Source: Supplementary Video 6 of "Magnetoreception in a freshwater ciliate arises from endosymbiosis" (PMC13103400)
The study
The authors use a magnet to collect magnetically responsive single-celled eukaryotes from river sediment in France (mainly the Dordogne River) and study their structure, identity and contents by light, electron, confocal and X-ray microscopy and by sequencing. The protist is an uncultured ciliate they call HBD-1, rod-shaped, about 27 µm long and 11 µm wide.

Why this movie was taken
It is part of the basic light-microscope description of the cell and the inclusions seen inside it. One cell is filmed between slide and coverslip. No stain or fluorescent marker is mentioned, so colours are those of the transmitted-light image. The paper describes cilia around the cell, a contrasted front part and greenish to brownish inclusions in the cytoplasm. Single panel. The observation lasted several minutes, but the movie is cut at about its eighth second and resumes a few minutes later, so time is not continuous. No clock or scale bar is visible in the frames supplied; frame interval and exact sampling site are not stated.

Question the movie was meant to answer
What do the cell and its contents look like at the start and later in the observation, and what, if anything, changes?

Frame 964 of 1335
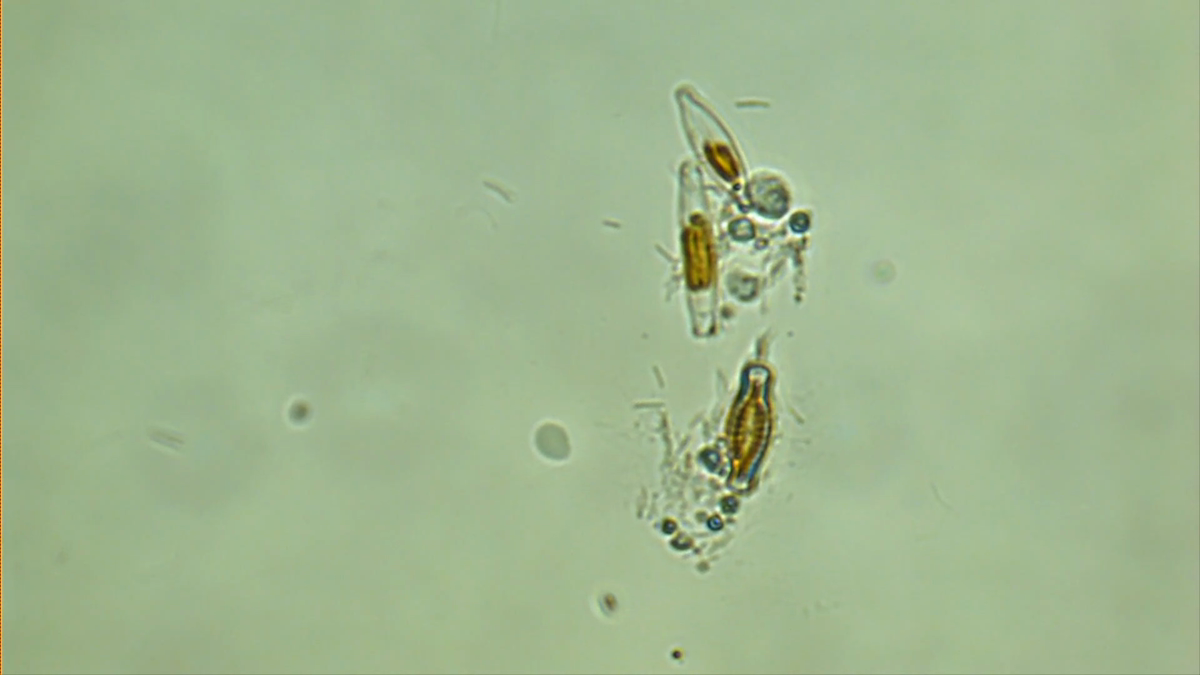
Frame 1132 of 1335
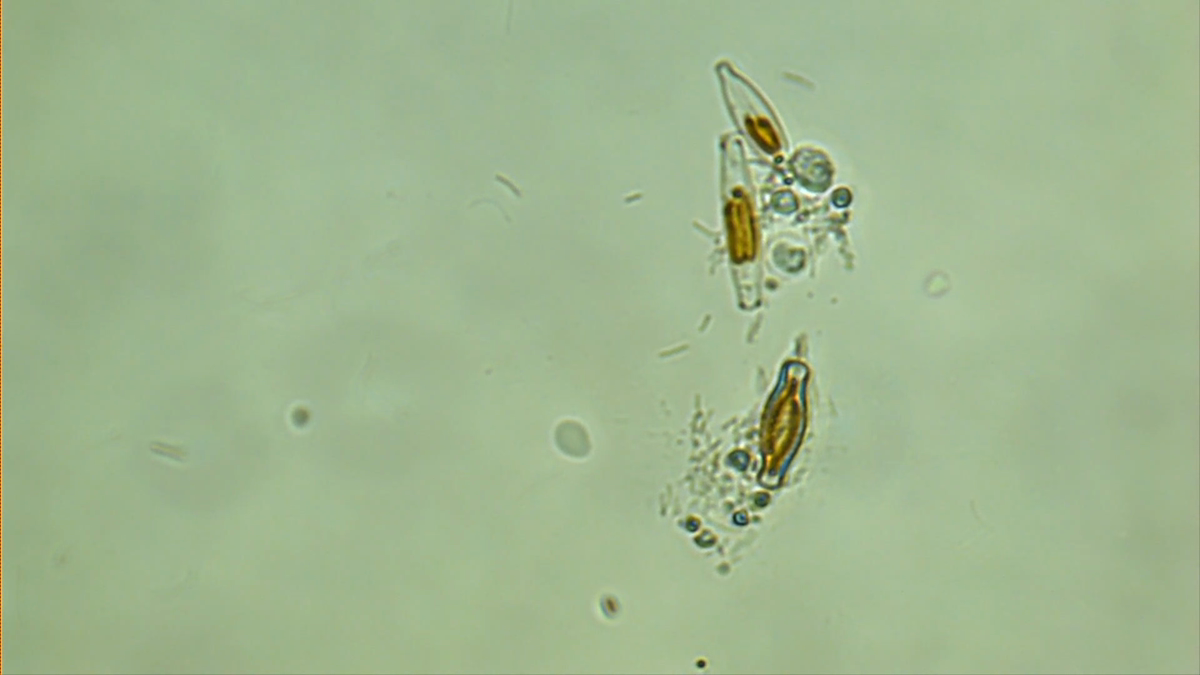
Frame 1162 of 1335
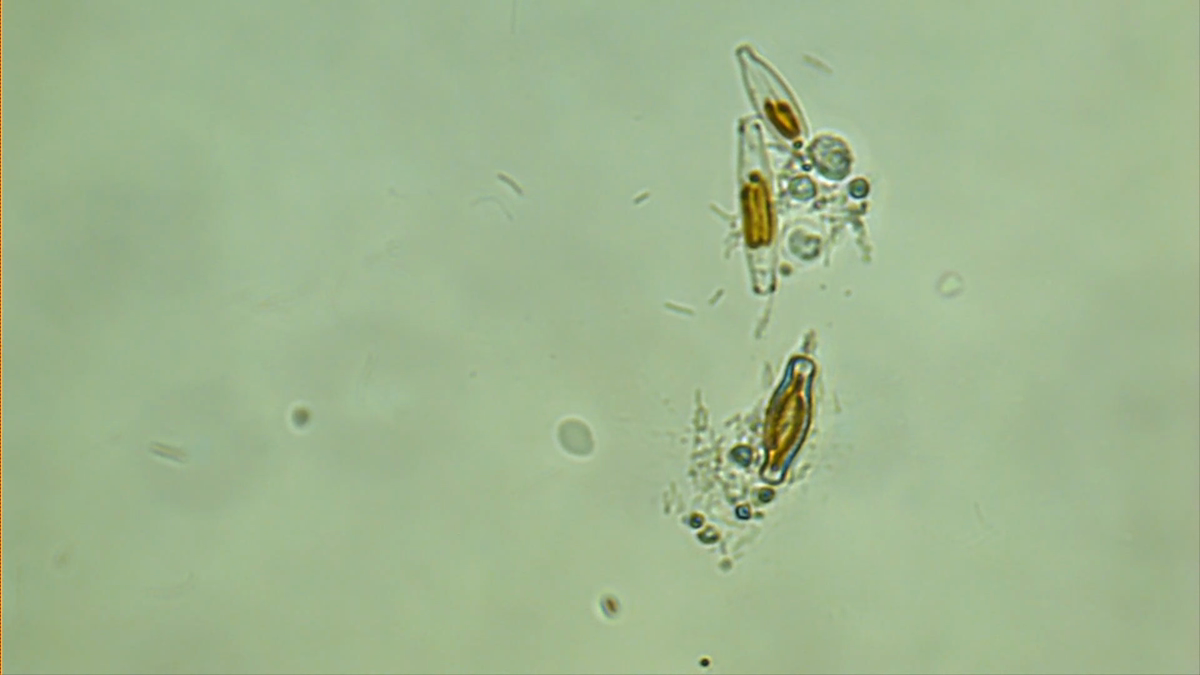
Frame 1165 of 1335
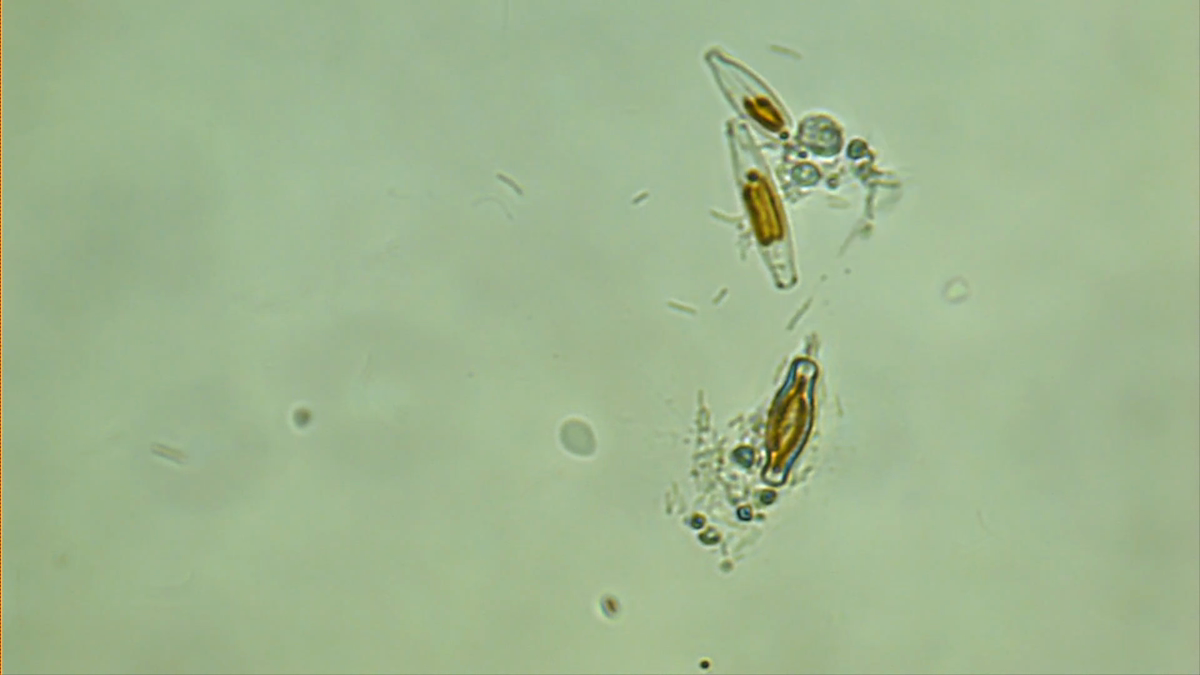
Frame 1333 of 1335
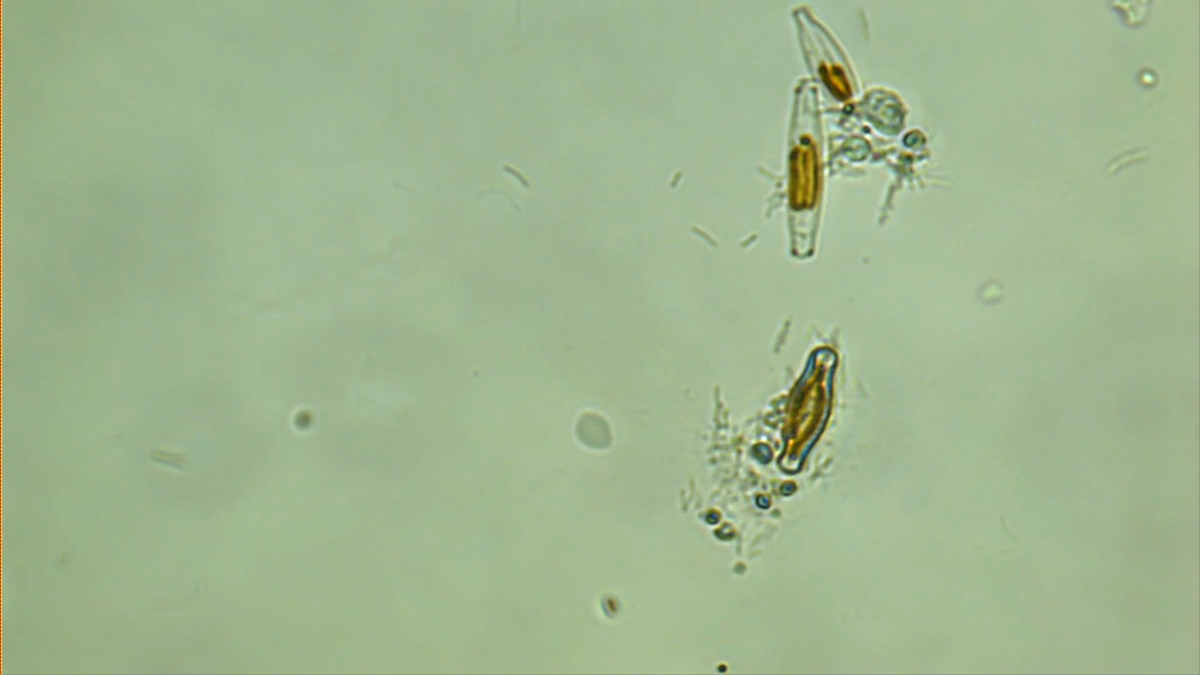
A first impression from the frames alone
Ejected fragment, droplet and rods keep travelling as a loose formation long after the jolt. Seen: between frames 1162 and 1165 the vesicle and neighbouring globule leave their place. By frame 1180 a similar-sized fragment, a ring-like droplet and rods lie roughly one intact-cell length away. They then move outward together, slowing, to the end. Known: at this size in water, viscosity stops a thrown particle almost at once, so an instantaneous kick cannot make it coast for over 100 frames. Inference: something sustained the motion. This could be a fluid jet, an expanding transparent gel or mucus holding the pieces, an elastic tether still relaxing, or a motile body dragging them. The springy return of both diatoms suggests elastic energy was stored in the unseen matrix of the remains. The fragment's identity with the vesicle is likely but not proven.

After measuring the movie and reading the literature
Debris from a burst cell drifts on afterwards
In one dying ciliate's remains, a vesicle and a globule were suddenly thrown out in two pushes within about half a second and then drifted outward for seconds, at first three to five times and at the end about one and a half to two times as fast as the surrounding flow predicts, but what kept them moving was not identified.

What drove the late motion cannot be tested here: pressure, membrane tearing and flow at the pieces' own depth were not recorded. A test for swelling before the event was negative but weak, and ejecta and diatoms do not share a stable time constant. This is one event in one dying cell (1 of 1 movie showing late remains; 0 of 1 other movie opened).

What is seen is solid. The ciliate has already fallen apart into diatoms, vesicles, rods and threads. Between frames 1162 and 1165 a vesicle and a small globule leave their place beside the elongated diatom. Blurred intermediates in 1165 and 1168 identify them with the later 'fragment' and 'ring-like droplet'. A stationary particle rules out a camera jump, while the pointed diatom is thrown about 17 px and a free ring about 8 px, and both recover about half by 1171.

The launch has a second stage the first reader missed. The globule nearly stops in 1168-1171, then covers about 64 px in one step by 1177; the fragment also speeds up, then drops to slow drift at 1180, about 30 µm or 1.1 cell lengths away (some positions by eye).

Both bodies then drift outward, slowing. The preparation was already stretching that way before the burst, so I compared them with an affine background. They move 3.4 and 5.0 times the predicted speed at first, 1.9 and 2.3 times in 1243-1282; the droplet 1.6 times at the end. Leave-one-out errors are large: the excess is clear to 1243, reasonable to 1282, and marginal afterwards (26 against up to 17 px per 100 frames). Bodies this small stop in microseconds in water (established physics), so the reader is right that one instant kick is not enough.

The 'formation' is looser than claimed. Two of two tracked bodies travel on, but fine granules about 75 px from the droplet move like free background particles, and the lower rod tumbles and drops back (by eye; tracking failed). This argues against one gel sheet. My best reading (about 45%) is a ruptured compartment, two pushes, then a decaying outflow or viscoelastic relaxation over existing drift. Drift at a faster depth remains possible late (about 25%).

The source paper states that cells explode and uses this movie for diatoms; Figs 1 and 2 and Supplementary Fig. 4 do not show the ejection. The nearest opened paper, on malaria gametocyte egress, already shows stepwise rupture releasing internal bodies. What is left is one tracked instance in a ciliate's remains: real, of modest interest, with no shown biological role.

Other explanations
1) Ambient stretching flow, with ejecta at a faster depth, for the late phase (about 25%). For: drift existed before the burst; in 1282-1333 droplet excess is 26 against leave-one-out errors up to 17; depth unknown. Against: granules and ring, nearby or similarly out of focus, are slower; fragment and droplet slow threefold or more while ring drift hardly changes.
2) Expanding transparent gel or mucus carrying all pieces (about 15%). For: loose co-motion, recoil. Against: granules stay behind at free-particle speed (predicted within 4-7 px/100 frames), globule overtakes, rod tumbles, no gel edge seen.
3) Elastic tether (about 5%). For: diatoms relax. Against: pieces move away, no strand.
4) Motile body dragging pieces (about 5%). For: a rod tumbles nearby. Against: both bodies slow together after 1183; rod lags (by eye).
5) Edit, camera or stage jump (<2%): stationary particle.
6) Fragment entered from elsewhere (<3%): intermediates in 1165-1168.

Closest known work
NEAREST OPENED: PMC5824807 (malaria gametocyte egress, 56 events by high-speed video): swelling, sequential membrane rupture, internal vesicles extruded through a pore. Same: stepwise rupture releasing internal bodies. Differs: biological egress, no long drift in the passages read. What is left as new: only that one instance in a ciliate's remains was tracked, with two pushes and slow drift.
PMC13103400 (source, opened): same movie; explosion reported, not this ejection.
PMC4197780 (opened): osmotic swell-burst cycles of giant vesicles, pores open 0.3-1 s. Same: possible basis for prolonged or repeated efflux. Differs: no objects tracked.
PMC10575873 (opened): viscoelastic recoil of colloids over seconds; states simple liquids relax in microseconds. Differs: tweezers in micellar fluid.
PMC4070682 (abstract only): Colpoda excystment vacuole ruptures the cyst by internal pressure.
PMC12811490 (abstract only): ciliate extrusomes.

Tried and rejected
Edit or camera jump (stationary P3). Fragment from elsewhere (intermediates). Background drift alone before 1243 (excess exceeds leave-one-out errors); not rejected for the last window. One coherent gel sheet (granules left behind). Swelling before the burst: kymograph negative but no positive control, so it does not count. A shared time constant of ejecta and diatoms: withdrawn, depends on start frame. Automated rod tracking: failed, jumped to granules. Automated globule position in 1174 and two template-tracker fragment positions were poor; replaced by region centroids or image reading. Frame timing: Video 3 has near-duplicate frames about every fifth, so step speeds may err by tens of percent; this cannot by itself produce a 64-px step after near-standstill. Searches for cell-rupture jets found no matching protist case, within open titles and abstracts only.

